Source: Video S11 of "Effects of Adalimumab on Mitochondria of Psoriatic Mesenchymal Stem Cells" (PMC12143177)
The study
The authors isolate mesenchymal stem cells from skin biopsies of psoriatic patients and healthy controls, treat patient cells in culture with adalimumab (an antibody that blocks TNF-alpha), and examine mitochondrial shape and function with and without added oxidative (H2O2) or inflammatory (LPS) stress.

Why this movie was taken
It is one of a set of live recordings of control, psoriatic and adalimumab-treated psoriatic cells under each stress. Here, patient cells given 10 µg/mL adalimumab for 72 h are filmed during LPS treatment (given as 2 h). Single grey panel: label-free holotomography, where brightness reports refractive index, not a fluorescent marker. A companion movie shows mitochondria with mito-cherry. Each frame is a maximum-intensity projection of a z-stack, one every 2 min; printed clock 0 to 136 min; scale bar 10 µm. The clock and grey contrast fit an LPS refractive-index movie; the cell group is known only from the caption.

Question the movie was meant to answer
Do the cells and their visible internal structures change during LPS exposure after adalimumab treatment, and if so how and when?

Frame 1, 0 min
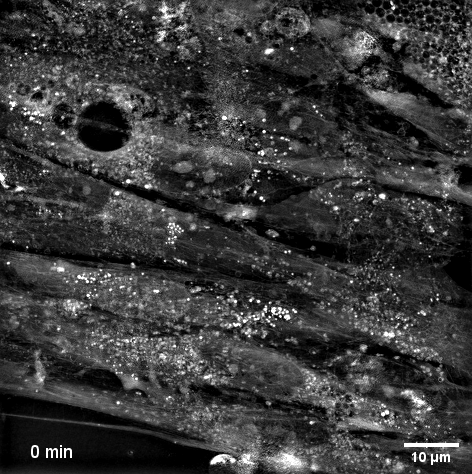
These are skin mesenchymal stem cells from a psoriatic patient: flat, fibroblast-like cells that pull on their substrate through actin bundles and secrete signals that shape local inflammation. LPS is known to act on such cells through TLR4 and NF-κB, inducing cytokines and often mitochondrial oxidative stress. Adalimumab does not block TLR4; it neutralises TNF-alpha, so it could damp any TNF loop that feeds back on the cells. The test is whether cell shape and organelles hold up under LPS after 72 h of the antibody.

At the start the cells are spread, elongated and aligned, overlapping in a crowded layer with fine fibres along their length, so adhesion and tension appear intact. An oval nucleus near the centre holds dense nucleoli. Bright round granules, clustered in several cells, are probably lipid droplets, perhaps with some dense lysosomes. Fine, winding threads in the close-up could be mitochondria, though refractive index alone cannot prove it.

Two cells already look unusual. One carries a watery, low-index vacuole about 10 µm wide beside smaller ones, and the cell at the upper right corner is packed with small vacuoles, like foam. Both suggest swollen endolysosomal compartments or stress, but being present at clock zero, they cannot yet be credited to LPS.

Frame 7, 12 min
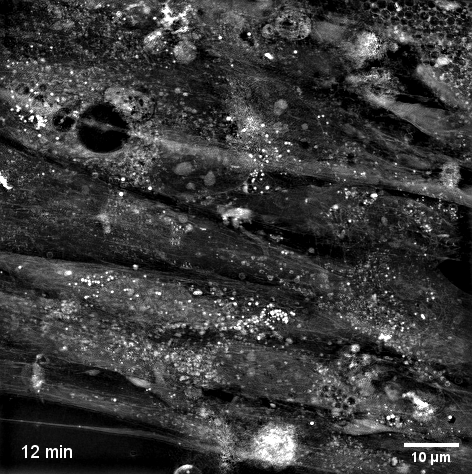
Over these first 12 minutes the cells keep their spread, aligned form, so adhesion and tension hold while a few edges and loose bodies rearrange. Beside the cell-free space at the lower left, a thick, dense foot of cell margin flattens and draws back by about 2 µm, and the low-index gap next to it lengthens; local retraction under actomyosin pull is likely. Between two neighbours below the centre, the low-index strip separating the droplet-rich from the granule-rich cell also widens from about 6 to 8 min, with granules along it, though a small change in sampled depth could cause this. The main droplet cluster stays together, while the smaller one in the cell above fades, through dispersal or lost contrast.

The large vacuole holds its size, and the small vacuoles in a cell at lower right, already present at clock zero, only become clearer, so swelling is not supported. A dense, granular mass appears at the lower edge, its upper margin reaching about 4 µm further into view by 6 min; it could be a rounded cell or loose material settling.

TNF transcripts peaked about 2 h after LPS in other human mesenchymal stem cells (PMC4957230), so a TNF loop is unlikely to explain these changes.

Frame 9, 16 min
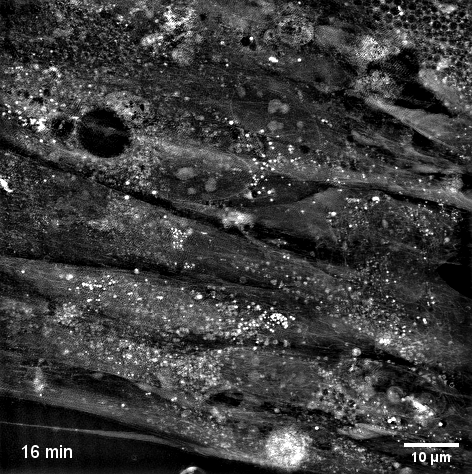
Over these four minutes the cells keep their spread, aligned form, and most of the change is probably a different depth being sampled. At 16 min the whole field steps sideways by about 0.6 µm in one interval, and structures across several cells sharpen or fade together, too uniformly for any cell's response. In the cell above the central nucleus, dense bodies that are probably nucleoli become clearer as granular haze thins. The bright strand across the large vacuole weakens, so it may lie above or below the vacuole.

This corrects my earlier reading: the small granule cluster that had faded reappears near its old place, so it had lost contrast, not dispersed. The low-index strip between the droplet-rich and granule-rich cells also narrows on one side, weakening the case for cells pulling apart there.

The cell right of the central nucleus shows its thin, pointed margin sharply again by 16 min. The same margin was outlined at clock zero and faded in between, so it probably returned to view rather than spread. The large vacuole stays about 9 µm wide and the small lower-right vacuoles persist, so there is no clear LPS-induced swelling.

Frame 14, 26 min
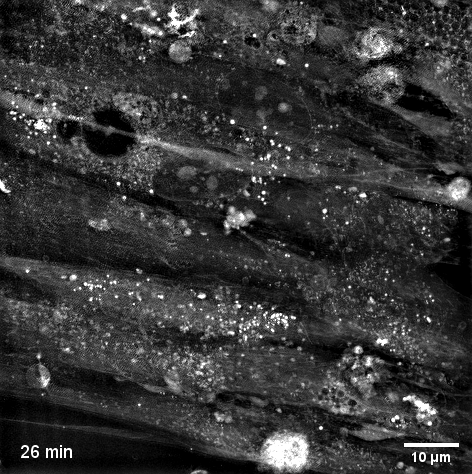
The cell layer keeps its stretched, aligned form through 26 min, and much of the change fits the sampled depth rising through it. Features probably near the substrate weaken together: fine fibres in the lower cell-free space grow dimmer without vanishing, the pointed margin right of the central nucleus is gone by 24 min, and the foam of small vacuoles in the corner cell loses contrast. None of these need be a cell response.

Meanwhile rounded bodies a few micrometres wide sharpen on several cells, notably at the right edge from 20 min, near the top, and at the lower left. They could be membrane blebs, shed fragments or dead-cell remnants lying on the layer; real bleb growth is possible but unproven.

The strand over the large vacuole becomes continuous with a long ridge beside the central nucleus, so it is probably an overlying process or tense bundle. The vacuole itself does not grow, and the lower-right vacuole cluster stays distinct without clear enlargement, so endolysosomal swelling remains unsupported. There is no layer-wide collapse under LPS.

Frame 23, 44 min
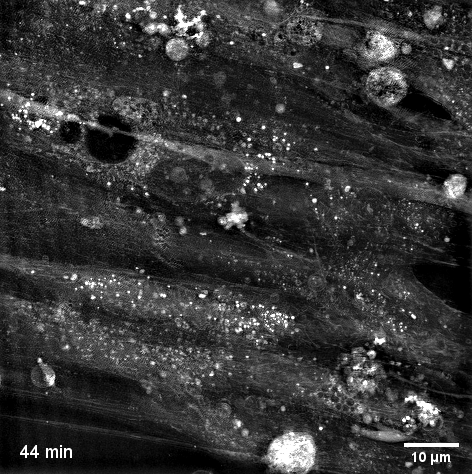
Two neighbouring cells at the right edge suddenly give way: after 26 to 42 min with a nearly constant, narrow gap, their contents recoil toward the layer's interior in a single two-minute step. By 44 min organelles in the cell below the gap jump about 0.9 µm and those in the cell above about 0.7 µm, while cells farther away move 0.2 µm or less. The gap's edge draws back 1 to 2 µm and becomes smooth and concave, as an edge held between adhesions does under tension. Loss of an anchor beyond the field, followed by elastic recoil and actomyosin pull, is the likely cause. A change of sampled depth would not move internal organelles in one region only, although nucleoli and the foam-like corner cell do fade slowly over this interval.

The rounded bodies near the top and at the lower edge gain crisp outlines by 36 to 44 min, at a roughly steady 7 to 9 µm. They are more likely rounded cells or dead-cell remnants on the layer than growing blebs.

The large vacuole keeps its size and the droplet-rich cluster holds together, so endolysosomal swelling remains unsupported.

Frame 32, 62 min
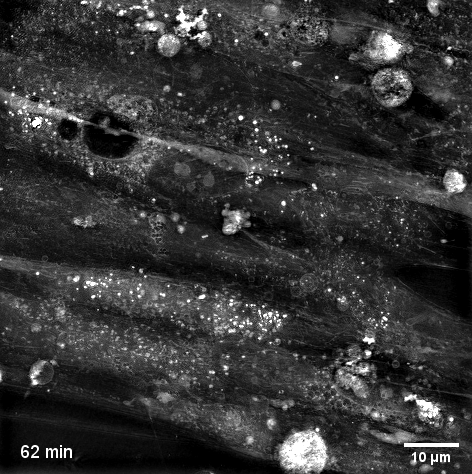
The recoil at the right edge runs down and the cells settle into a new, attached shape. Organelles beside the gap shift a further 1.1 µm toward the interior by 46 min, 0.5 µm by 48 and only 0.2 µm by 50, while distant cells stay almost still. The gap's edge draws back another 3 to 4 µm, mostly by 50 min, and then holds with a crisp outline. Such a decaying movement is what a tensed cell does after losing an anchor, and it establishes real retraction rather than a change of depth. LPS cannot be named as the trigger.

Elsewhere the layer keeps its alignment. Granules beside the right end of the central nucleus regroup: some line its margin around 50 to 52 min, and by 62 min several form a tight ring there, probably by motor-driven transport of lipid droplets or lysosomes.

The rounded bodies shift by 1 to 2 µm in different directions, so this is not stage drift, and the small lower-left body's dense crescent switches sides, as if it rolled. The central clump becomes more lobed by 60 min, through blebbing, fragmentation or turning.

The lower-right honeycomb persists without clear enlargement, and the large vacuole does not grow. In other cells NF-κB would be active by now, but refractive index cannot show that.

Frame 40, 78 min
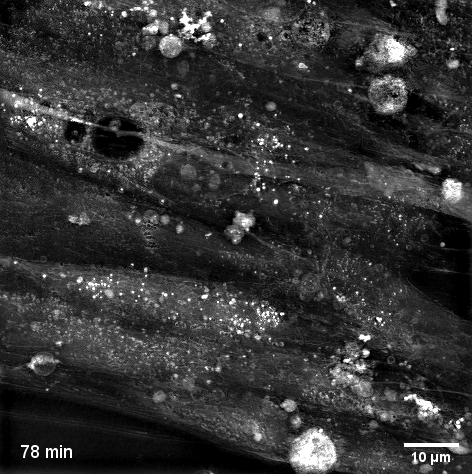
Cell edges become active at three places while the layer stays attached. At the lower right, a dense, spindle-shaped process or cell fragment that had only crept along lets go: a thin link at its rear parts between 66 and 70 min, and it then slides more than 10 µm along the cell axis by 78, at about 1 µm per minute. Release of a rear adhesion followed by contraction is likely.

Beside the rounded body at the right edge, a dense process brightens around 70 min, puts out a thin veil and a pointed projection by 72, and by 78 forms a flat, sharp-cornered sheet about 3 µm nearer the central nucleus. Arp2/3-driven ruffling could do this, but one margin cannot be tied to LPS, and a shift in sampled depth could reveal part of it.

At the nearby gap, the lower margin holds, but the thin end of the granule-rich cell above withdraws by 3 to 4 µm, leaving fine strands that are probably retraction fibres. Retraction therefore continues on that side.

The vacuole and central nucleoli move together about 1 µm along the cell axis, so this cell is probably sliding; the vacuole does not swell. The granule ring by the nucleus loosens into a short row, and the central clump shows two lobes, through fragmentation or turning.

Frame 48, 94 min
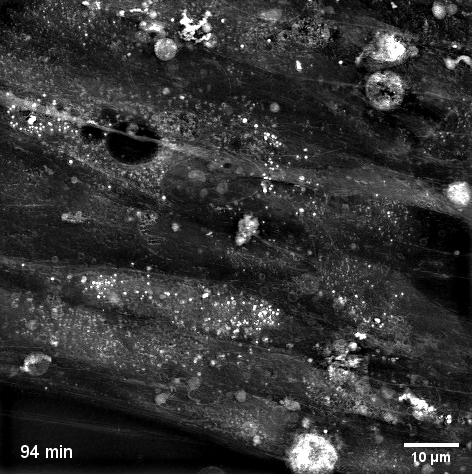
The spread sheet beside the rounded body at the right edge collapses toward that body, a fast retraction within an otherwise stable cell layer. It begins drawing back by 80 min, condenses into a compact patch with pointed projections by 84, and merges with the body around 90 to 92, its free edge having travelled about 14 µm at a little over 1 µm per minute. Actomyosin contraction after adhesion release is likely. The sheet therefore probably belongs to the rounded body, a living cell or cell fragment, rather than to the neighbouring margin as I suggested. Nothing ties this to LPS.

At the gap just below, the thin end of the granule-rich cell keeps withdrawing, by another 2 to 4 µm, and the strands it leaves stay stretched across the cleared space.

The cell with the vacuoles keeps sliding: its nucleoli advance about 1.5 µm and its large vacuole 2 to 3 µm the same way. The vacuole shifts beneath the strand, supporting an overlying process, but shows no clear swelling.

The central clump returns to one elongated mass by 94 min, so its two-part shape was probably turning or rearrangement. The droplet-rich cluster persists.

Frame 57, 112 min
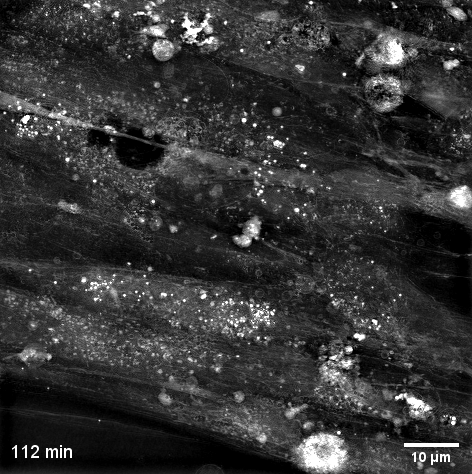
A margin near the right edge, between the ring-like rounded body and the dense one beside the gap, is reorganising into a tense web while the layer stays attached. It shows a lobed edge at 100 min and a fine oblique strand across the cell axis by 106; by 108 the strand thickens into a triangular fold, and by 112 it branches into bands toward the dense body. Probably a thin lamella is being folded and pulled taut by actomyosin between adhesions; a new protrusion, or part of an existing one entering the sampled depth, is also possible. The cleft beside the ring-like body, which had grown faint, darkens again with a straight, sharp edge, consistent with local tension.

At the gap, the withdrawal of the granule-rich cell slows: its thin end has cleared the space by about 104 min and leaves only fine strands.

The large vacuole and its smaller companion advance about 1.5 µm, but the nucleoli now move about 1 µm back toward them. That weakens my whole-cell sliding reading: the vacuoles may move independently within the cell. Neither swells.

The central clump becomes two-lobed again, favouring turning or reversible rearrangement. The droplet cluster persists, and nothing here separates an LPS response from ordinary motility.

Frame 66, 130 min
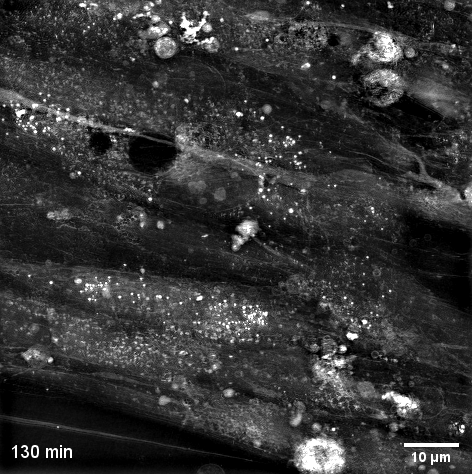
The tense web near the right edge ends in retraction: a thin cell process lets go of its surroundings and is drawn toward the dense body beside the gap. From 116 to 120 min it narrows into a Y-shaped process with a fine strand running up toward the ring-like body. That link thins by 124 min and has let go by 126, and the fork travels 5 to 6 µm between 124 and 130, at close to 1 µm per minute, while the dense body moves partly out of view. Actomyosin pull after adhesion release is likely, with the thin trailing lines perhaps retraction fibres. This makes a new protrusion, one of my earlier options, less likely.

The large vacuole advances 2 to 3 µm toward the nucleus while nucleoli and the smaller vacuole move only about 1 µm, supporting independent transport within the cell. It does not swell. A vacuole about 2 µm wide becomes distinct in the granular cell near the upper rounded body, by formation or focus. The droplet cluster and layer persist, so any LPS effect remains local and unproven.

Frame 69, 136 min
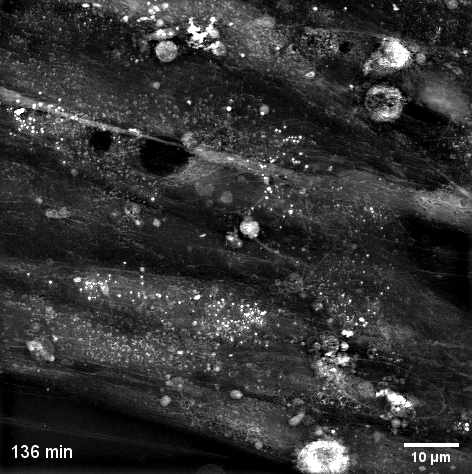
The retracting process at the right edge almost finishes withdrawing while the layer stays attached. Its fork moves another 2 to 3 µm by 132 min and is out of sight by 134, leaving a single tapering strand that shortens by 136 and faint lines that are probably retraction fibres.

In the cell right of the nucleus, a ring of granules strings out by 132 min into a row along the cell axis and holds, which fits motor-driven organelles on microtubules. The large vacuole advances about 2 µm and becomes more pointed against the nucleus. The nucleoli now shift about 1 µm the same way while the smaller vacuole stays put, so the vacuole may be pushing the nucleus, or both are being carried.

The central clump leaves one compact, round piece beside smaller ones. The ring-like body slips 2 to 3 µm from its upper neighbour, which fits loose attachment.

Over the full movie, neither vacuole swelling nor layer collapse appears. The cells tolerate LPS structurally, but without comparison cells this cannot be credited to adalimumab.

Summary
These patient stem cells hold a crowded, aligned layer through adhesion and actin tension while motors move their organelles. LPS probably signals through TLR4, which adalimumab does not block; the antibody could only damp a TNF loop. Neither pathway is visible here.

From 0 to 26 min most change followed the sampled depth, apart from a flattening cell margin at the lower left. At 42 to 44 min two cells at the right edge suddenly gave way: their contents recoiled and the gap between them widened, mostly by 50 min. From about 60 to 104 min the upper of the two withdrew its thin end by several micrometres, leaving fine strands that resemble retraction fibres. Granules ringed the central nucleus's right end by 62 min and had loosened by 78.

Between 66 and 78 min a spindle-shaped process at the lower right let go and slid more than 10 µm. From 70 to 78 min a sheet spread beside a rounded body, then withdrew into it by about 92. Nearby, a tense web formed from 100 to 112 min, let go by 126 and had nearly gone by 134. The large vacuole travelled about 12 µm toward the nucleus, mostly after 78 min, without swelling. The droplet-rich cluster loosened slightly but persisted to 136 min.

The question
The movie answers partly. Cells and internal structures do change: margins and processes retract (42 to 50, 60 to 104, 66 to 78 and 116 to 134 min), a sheet spreads and collapses (70 to 92 min), and granules and a large vacuole move (62 to 136 min). Comparing 0, 62 and 136 min shows no layer-wide detachment, rounding or vacuole swelling. The foam-like corner cell fades during the first 40 min, but whether it recovered, moved or left focus is unclear.

It cannot say whether LPS caused these changes or adalimumab limited them, because there is no baseline before LPS. In the companion LPS recordings, untreated patient cells also stay attached, and healthy control cells extend and withdraw sheets and leave fibres, so such edge movements are not peculiar to adalimumab; those fields are sparser, so this is no matched comparison. Fine threads are not identified, so mitochondrial shape and function remain unanswered.

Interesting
First, the right-edge recoil decays: organelles beside the gap are still until 42 min, then move about 0.9, 1.1, 0.5 and 0.2 µm in successive two-minute steps, while distant cells barely move. This fits a tensed cell losing an anchor. In other cells partial loss of adhesion triggers actomyosin remodelling and retraction fibres (PMC10165398). I am confident of the movement, less sure of the trigger. Image paxillin and traction forces, with and without LPS.

Second, the large vacuole moves about 12 µm while the nucleoli advance only 4 to 5 µm, and it ends pointed against the nucleus. This suggests transport within the cell, or flow pressing it forward. I am fairly sure of the independent movement, unsure of its cause. Label with LAMP1 and dextran, then depolymerise microtubules or inhibit myosin II.

Third, neighbouring cells appear to slide in opposite directions: the vacuole-bearing cell's nucleoli advance while the droplet cluster below shifts about 4 µm the other way. Stage drift cannot explain this, although organelle transport could. Confidence is moderate. Track membranes and nuclei together, with and without LPS.

